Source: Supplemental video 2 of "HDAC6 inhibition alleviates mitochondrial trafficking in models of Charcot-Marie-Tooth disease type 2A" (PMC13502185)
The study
The authors put the patient variant R94Q into one copy of MFN2, a mitochondrial outer-membrane GTPase, in human embryonic stem cells (line MShef11), turn edited and unedited cells into spinal motor neurons, and compare mitochondria in their axons.

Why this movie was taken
It is one of two movies that go with the axonal transport measurements in MFN2 R94Q/+ and MFN2 +/+ neurons. The file has no label and the caption gives only the number, so which genotype is shown is unsure. Neurons at about day 36 of differentiation, 48 h after transfection with Mito-DsRed2 (marks mitochondria; taken to be the white signal here) and GFP (fills the cell; imaged separately, only at the start and end). Single panel: a narrow strip of the field. Widefield, 60x oil objective, 37°C, one image every 0.5 s for 2.5 min. No scale bar is visible; the direction of the cell body is not given.

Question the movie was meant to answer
Do mitochondria move along this axon, and if so how many, in which direction, how fast and how continuously?

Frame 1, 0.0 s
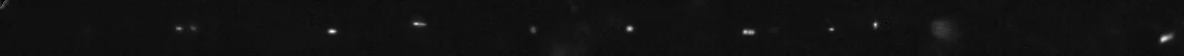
This axon belongs to a human motor neuron, and its mitochondria are spread along it as separate, short organelles rather than a network. About ten Mito-DsRed2-labelled dots and short rods lie roughly in single file, some close together in pairs, with long unlabelled stretches between them. The axon itself is invisible here because the GFP fill was imaged separately.

From other work, mitochondria supply ATP and buffer calcium locally. Kinesin-1 carries them outward along microtubules and dynein carries them back, both coupled through Miro and TRAK adaptors, while anchors such as syntaphilin hold many in place. MFN2 fuses outer membranes, contributes to contacts with the ER and binds the Miro/TRAK machinery, so R94Q could affect both mitochondrial shape and transport. Human motor neurons depleted of MFN2 have shorter mitochondria (PMC8482798), so short profiles fit reduced fusion, but healthy axonal mitochondria are often short too, so they do not reveal the genotype.

A single frame cannot separate docked mitochondria from moving ones. The recording will test which leave their positions, how fast and with what pauses; without a known cell-body side, direction cannot be called anterograde or retrograde. The faint round haze in the row could be one or more mitochondria lying out of focus, or material outside this axon; one frame cannot tell.

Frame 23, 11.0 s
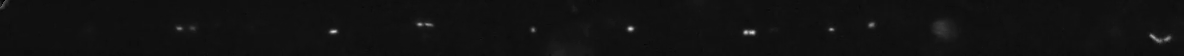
Most of the axon's mitochondria hold their positions for these 11 s, as expected of anchored or paused organelles, while the group at the end of the row beyond the haze abruptly rearranges. It stays a compact, bright body with a dimmer tail until 9 s, changing only slightly. By 11 s a thin rod points back toward the other mitochondria, with a shorter piece behind it and a dim gap between them. Probably two overlapping mitochondria are separating as a motor pulls one along a microtubule, since the bright overlap disappears as they spread. A single mitochondrion being stretched or dividing could look similar, so this is not proof of fission.

A second mitochondrial profile, third along from the opposite end, lengthens more gradually and resolves into two spots, again fitting either a pair sliding apart or one organelle narrowing in the middle. Neither event yet amounts to sustained transport, and whether the moving rod heads toward the cell body is unknown.

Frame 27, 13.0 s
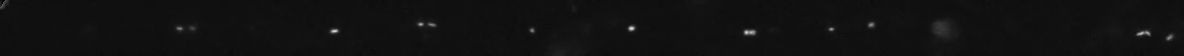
One mitochondrion is now being transported: the thin rod leaves its partner and glides toward the rest of the row for the full 2 s, covering about its own length. Its front and rear advance together, so the whole organelle is moving rather than stretching. Movement is fairly steady at first and roughly doubles in speed in the last half second, probably as motors meet less resistance. If the rod is 1-2 µm long, its average speed is about 0.5-1 µm/s, typical of kinesin or dynein.

The rod bends over a crest that stays in place as it passes, so it is probably following a curved microtubule track. The dim spot at that bend could be a tilt or a thin region, not evidence of division. The piece left behind slips slightly the other way, then holds, consistent with a released or tethered organelle; the gap still does not exclude earlier fission.

The other mitochondria stay put; the third-along pair spreads slightly by 11.5 s, then stops.

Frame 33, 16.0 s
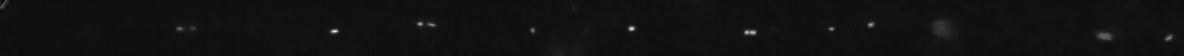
The transported mitochondrion keeps running toward the rest of the row without a full pause, covering nearly three of its own lengths in 3 s. It is fast until 14 s, slows to little more than half that pace until 15 s, then speeds up again. It never reverses, so one motor type probably dominates, with the dip reflecting brief drag or fewer engaged motors. At 1-2 µm long, it would average roughly 0.8-1.8 µm/s, still within the kinesin or dynein range.

The rod straightens once past the crest and its halves stay together, supporting a bent organelle rather than division. From about 14.5 s its leading end blurs, then all of it by 15.5 s, while docked mitochondria stay sharp. The axon probably carries it out of focus, so this is not evidence of swelling.

The haze ahead could likewise be mitochondrial material lying deeper along this same axon. The partner left behind and the other mitochondria stay put.

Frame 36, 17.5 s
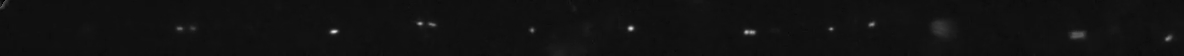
The travelling mitochondrion has settled into a steady, one-way run toward the rest of the row, with nearly equal steps in all three half-second intervals and no pause or reversal. It covers a little over one and a half of its blurred lengths in 1.5 s, slightly above its average pace over the previous 3 s. This suggests that one motor type is still dominant and that the organelle now meets little resistance. If it is really 1-2 µm long, its speed is about 1-2 µm/s, toward the upper end of kinesin- or dynein-driven transport; blur makes this approximate.

The organelle tilts slightly at 16.5 s and is level again by 17 s, probably following a gentle bend in its track. It stays whole and about as defocused as before, so the axon may have levelled out here. The haze is still well ahead, leaving its link to this axon untested. The partner left behind and the other mitochondria hold their places, as docked organelles would.

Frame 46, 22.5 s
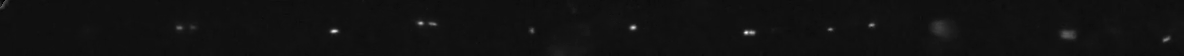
The travelling mitochondrion halts: it advances only about half its blurred length by 18.5 s, then stays in place to 22.5 s apart from a slight wobble. At its earlier pace that distance takes roughly half a second, so it stopped fairly abruptly, its first clear pause of the run. It halts in an otherwise empty stretch, well short of the haze, so no visible mitochondrion blocked it.

Its motors have probably detached, stalled at a microtubule end or obstacle, or been overridden by a tether. Elsewhere, rising calcium acting through Miro, or anchoring by syntaphilin, can arrest mitochondria, but neither is visible here. Without a lasting reversal, opposing motors did not take over. Four seconds cannot separate a brief pause from docking.

The organelle stays defocused, perhaps slightly more so, and its paired stripes are probably blur, not division. The other mitochondria remain docked; the single bright one midway along the row creeps by only a fraction of its size toward the paused mitochondrion, more like tethered jostling than transport.

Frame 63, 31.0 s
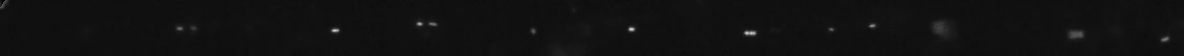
The paused mitochondrion stays halted until about 28 s, roughly 9.5 s in all, then slips back the way it came. By 29.5 s the whole organelle has moved just under half its blurred length, and it holds there to 31 s. Neighbouring docked mitochondria do not shift with it, so this is local movement, not drift of the whole axon.

Opposing motors probably won briefly before stalling or being restrained again. A strained tether or bent microtubule could instead have recoiled after the motors let go; one short step cannot decide between them. This qualifies my earlier statement that opposing motors did not take over, though sustained reverse transport has not begun.

The partner left behind creeps toward the row by a fraction of its length until about 27 s, then partly returns, while the bright mitochondrion midway along reverses its earlier creep. Such small back-and-forth shifts fit tethered organelles. The rest stay docked.

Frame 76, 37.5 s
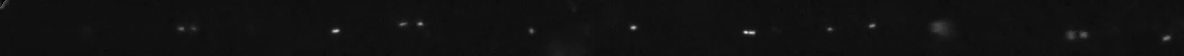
A second mitochondrion is now moving: the dimmer rod of the third-along pair stays put until 33 s, then runs past its brighter neighbour, away from the first traveller's side. It overlaps the neighbour at 34 s, emerges beyond it by 35.5 s and nearly stops by 37.5 s, having covered about three of its own lengths. At 1-2 µm long it would average roughly 1-2 µm/s while running, in the motor-driven range. The neighbour shifts slightly the same way, then returns, as if dragged against an elastic tether.

Both keep their distinct shape and brightness, so they probably passed without substantial matrix mixing, though brief fusion cannot be excluded. Such passing is common and does not reveal the genotype. This pair is therefore probably two organelles, not one narrowing.

The first traveller stays near its halt, but by 37.5 s it resolves into two spots, one extending back the way it came. That weakens my blur explanation. No mitochondrion was visible at this place before it arrived, so both spots probably came with the traveller: either two overlapping mitochondria carried together are separating, or one is stretching or dividing. The others stay docked.

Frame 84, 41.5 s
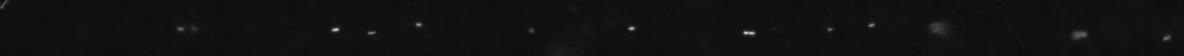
The second traveller keeps going in the same direction, but in short bursts. It barely moves until 38 s, runs, halts at about 39.5-40.5 s, advances again by 41 s, then nearly stops. It covers between three and a half and four of its own lengths in 4 s, about the same average pace as its dash past its neighbour although it now includes a halt, because the bursts themselves are faster: the jumps at 38.5-39 s and 40.5-41 s each cover about one length in half a second. It never reverses, so one motor type probably stays dominant, with engagement repeatedly lost or slowed by local obstacles. The rod tilts, then levels without stretching, as if following a gently bent track. It is approaching a bright docked mitochondrion but has not reached it.

The first traveller's two spots draw together by 39.5 s and stay compact, mainly because the spot farther along its original path moves back onto the other. This argues against two freely separated daughters. A stretched organelle recoiling, or two tethered ones overlapping again, fits better; contact alone does not show fusion. The other mitochondria stay docked, apart from slight creep.

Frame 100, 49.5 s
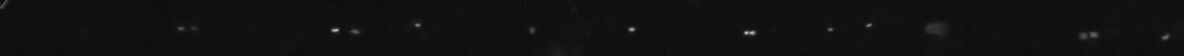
The first traveller and its companion spot now behave like two separate mitochondria held in loose association. They collapse into one brighter, round body at 43.5-44.5 s, then lengthen again and stand apart from 46.5 s with a dark gap between them. The brightening fits stacked matrix signals, and the clean separation weakens my argument at 41.5 s against separate daughters. A rod tilting end-on could explain the collapse, but not easily the gap, unless a thin unlabelled bridge remains. The spot back along the route leads away, then the other closes up by 49.5 s, so both shift back the way the first traveller came. Reverse-directed motors plus a shared tether would explain this stepwise following; two independently driven organelles also could.

The second traveller advances in two bursts, pausing at 43-44.5 s between them, and comes within half its length of the bright docked mitochondrion at 46 s. It slips back slightly, approaches again by 48 s, then slips back by about two thirds of its length by 49.5 s without touching it. These first reversals suggest recoil or a brief opposing pull. The others stay docked.

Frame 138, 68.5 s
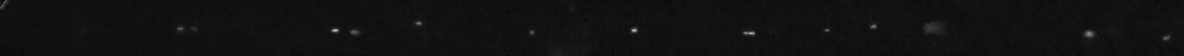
The second traveller tries again and falls back: after 53 s it moves up to the edge of the bright docked mitochondrion, leaving only a thin gap at 53.5-54 s, then retreats by about its own length by 56 s and parks there to 68.5 s, rounder and dimmer as it leaves focus. A full-length return without contact suggests recoil of a tether or a brief win by opposing motors rather than docking at the target.

The first traveller's two bodies reunite and stay together: by 52.5 s the one farther along the original route has closed onto its companion, which hardly moves. They remain one compact, brighter body through 65 s, much longer than the brief collapse at 44 s. One probably acts as the anchor while the other is pulled or recoils onto it. Lasting contact permits fusion but does not show it, because stacked matrices carrying the same label look alike. From 65 s the body shifts over a third of its width along the original route, becoming slightly broader and dimmer, so the stepwise return has not continued.

The mitochondrion nearest the haze creeps away from it until 52 s, then hops back toward it by nearly its own size by 56 s and holds there, suggesting a brief motor pull or tether slip. The others only creep slightly.

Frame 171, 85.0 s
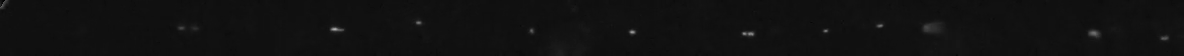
The second traveller ends its long pause and reaches the bright docked mitochondrion it had stopped short of. It creeps closer from 70 s, steps over half its length at 74-75 s, then rocks back and forth by nearly half a length between 80 and 84 s before making contact at 84.5-85 s. Its earlier direction finally prevails, so the same motor type has probably re-engaged against a restraint that keeps pulling it back. MFN2 acts at such outer-membrane contacts, but the joined profile keeps a bright part and a dimmer tail, so there is no sign yet of matrix mixing.

The first traveller's compact body drifts along its original route by about half its width until about 79 s, then jumps back nearly one width between 82 and 85 s, resuming its reverse steps. It broadens first on the side it then moves toward; one member of the pair may be leading again, though stretching or defocus could look similar. Between 64 and 76 s the tight pair, the mitochondrion next to it and the haze creep a little the same way while others do not, so part of the slow drift may be a shift of that stretch of axon or its cytoskeleton. The quick return is the traveller's own, fitting reverse-directed motors or a recoiling tether.

The mitochondrion nearest the haze hops toward it again by about its own size at 81-82 s. The others stay docked.

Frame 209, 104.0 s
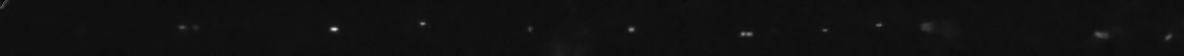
The second traveller merges into one profile with the bright docked mitochondrion, probably drawn fully alongside it by the same motor. The dimmer tail is gone by 86 s, leaving a compact, brighter body. A tail reaches back along its route again at about 95-97 s, then it is compact until 104 s. Fusion is possible, but two stacked matrices would look the same, and the brief return of the tail hints that they are still separable.

The haze now resolves into two bodies: a brighter one stays, and a fainter, rounder one emerges from 95 s, stands largely clear by 102 s and shifts the way the first traveller is retreating. The haze is therefore probably at least two mitochondria lying deeper in or near this axon, one of which is being pulled or released from the other; division of one defocused organelle could look similar.

The first traveller's body creeps back by a further third of its width until about 88 s, holds, then lengthens on its retreating side at 102-104 s without separating. Its two members may be sliding apart again, or one fused organelle stretching.

The partner left behind creeps slightly away from the row. The mitochondrion beside the merged pair moves by over half its size toward the haze after 100 s. The rest stay docked.

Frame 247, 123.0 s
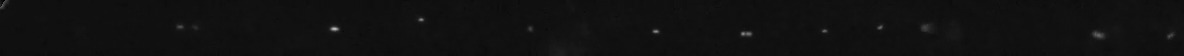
A third mitochondrion now breaks free: the one midway along the row, whose creep I read as tethered jostling, so its docking was only temporary. It holds until 115.5 s, then makes two quick advances separated by a 1 s pause and stops at 120 s, covering nearly four of its own lengths. At 1-2 µm long it averaged roughly 0.8-1.6 µm/s, within the motor range. It heads toward the first traveller's body, opposite to both earlier runs, so this axon carries mitochondria in both directions, as expected if both kinesin and dynein are active on uniformly oriented microtubules. Which direction is anterograde remains unknown. It looks dimmer beforehand, then brighter and sharper, probably moving into focus as it aligns with its track.

The second traveller's merged body extends a tail back the way it came briefly at 109 s and again at about 112-117 s, dims, then recompacts. This favours two overlapping, tethered mitochondria over complete fusion, though one fused organelle could stretch similarly.

The fainter body released from the haze keeps edging in the third traveller's direction and by 120 s a dark gap separates it from the brighter one. The first traveller's body holds its place; the others only jostle.

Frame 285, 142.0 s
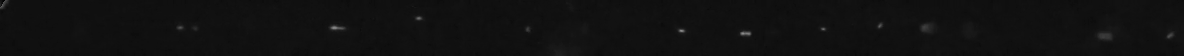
The third traveller resumes transport in the same direction, so its stop at 120 s was a pause. It stays put until 127.5 s, advances over one length by 128.5 s, pauses at 129-131 s, then makes its fastest move at 131.5-133 s and halts abruptly, staying still to 142 s. It covers nearly four of its own lengths in 5.5 s, at 1-2 µm long roughly 0.7-1.4 µm/s and close to its first run. Without any reversal, the same motor type has probably re-engaged. It stops well short of the tight pair ahead, so contact did not halt it.

The second traveller's merged body extends its tail back along its route by 129.5 s, recompacts by 132.5 s, then extends again from about 136 s and is still long at 142 s. Repeated separation along one line further favours two overlapping, tethered mitochondria over one fused organelle, though elastic stretching remains possible.

After 137.5 s the first traveller's body shifts back by about a third of its width. The faint defocused body that left the haze moves the same way by about its width between 129 and 138 s, then stops, so deeper organelles here also move in steps. The others only jostle.

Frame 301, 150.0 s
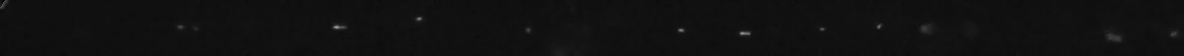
The first traveller's body makes one more reverse step as the 2.5 min recording ends. It holds until 147.5 s, then shifts about half its blurred length back the way it came by 150 s, tilting as if following a sloping track. Its retreat still comes in single steps separated by long holds, whether by reverse-directed motors or tether recoil.

The second traveller's merged body recompacts by 144.5-146 s, then extends its tail back along its route again by 147.5 s. This repeated cycle fits two tethered, overlapping mitochondria better than stable fusion, although an elastic single organelle remains possible. The third traveller stays parked, as does the faint body that left the haze, and the others only jostle.

Over the whole movie, three mitochondria made clear runs, two one way and one the other, in bursts of probably about 0.5-2 µm/s separated by long pauses. A fourth, defocused body crept in steps the same way as the third, while most stayed docked. Transport therefore works in both directions in this axon, but one axon of unknown genotype and polarity cannot show whether R94Q alters it.

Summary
This motor neuron axon keeps most of its mitochondria docked as short, separate organelles and moves a few in bursts. From other work, kinesin and dynein pull mitochondria along microtubules while tethers resist. Mito-DsRed2 shows the organelles, not their motors or anchors.

The first traveller left a partner at about 11 s, ran toward the rest of the row and halted by 18.5 s. From 28 s it stepped back intermittently, resolved into two bodies that parted and rejoined, and stayed one profile from 52.5 s; by 150 s it had lost about half of its outward distance. The second passed its neighbour at 33-37.5 s, continued the same way in bursts, approached a docked mitochondrion and fell back at 54-56 s, then joined it by 85 s. Their joined profile later lengthened and recompacted repeatedly. The third held until 115.5 s, then moved the opposite way in two runs, parking at 133 s. The out-of-focus haze split at 95-102 s, and its fainter part crept off in steps the third traveller's way. The rest mostly jostled or hopped briefly, so docking was the usual state but could be reversible.

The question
Partly answered. Mitochondria do move: three of roughly fifteen made clear runs, and a fourth, defocused body crept. Two ran one way (11-18.5 s; 33-46 s, then short steps back and forth to 85 s); the third (115.5-133 s) and the defocused body (95-138 s) went the other. The displaced organelles at 17.5, 41.5, 85 and 150 s show this. Run speeds were probably about 0.5-2 µm/s, assuming organelles 1-2 µm long, because no scale is visible. Motion was discontinuous: runs lasted seconds, pauses up to tens of seconds, and the first traveller backtracked. Anterograde and retrograde cannot be assigned without the cell-body side. In human motor neurons depleted of MFN2, 70-80% of axonal mitochondria were stationary or barely moving (PMC8482798), and the study's other recording shows a more crowded axon with at least five long runs. One axon each, of unknown genotype, cannot show an R94Q effect.

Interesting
1. Contact without evident lasting fusion. The second traveller's joined profile extended a tail repeatedly (96-150 s). The first traveller's two bodies separated cleanly at 46.5-51 s, then stayed together to the end, so they may be tethered, refused, or products of a division that rejoined. Moderately sure the second pair only overlaps; unsure about fusion or any link to MFN2. Test: photoactivate one matrix and watch for transfer, in both genotypes.

2. Stepwise backtracking. The first traveller halted where no mitochondrion blocked it, then retreated in small steps; the second repeatedly sprang back just before contact. Opposing motors or an elastic tether could cause this. In reconstituted transport, kinesin-1 is excluded from TRAK carried by dynein, avoiding a tug-of-war (PMC10011603), which keeps tether recoil a serious alternative. The backtracking is clear; the cause is a guess. Test: image microtubules and the ER alongside mitochondria, and acutely inhibit dynein or kinesin-1.

3. Spontaneous undocking. The third traveller stayed almost still for nearly two minutes, then ran without visible mitochondrial contact. Local calcium change or anchor release might free it. The release is clear; the trigger is unknown. Test: combine axonal calcium imaging with syntaphilin knockdown and longer recordings.

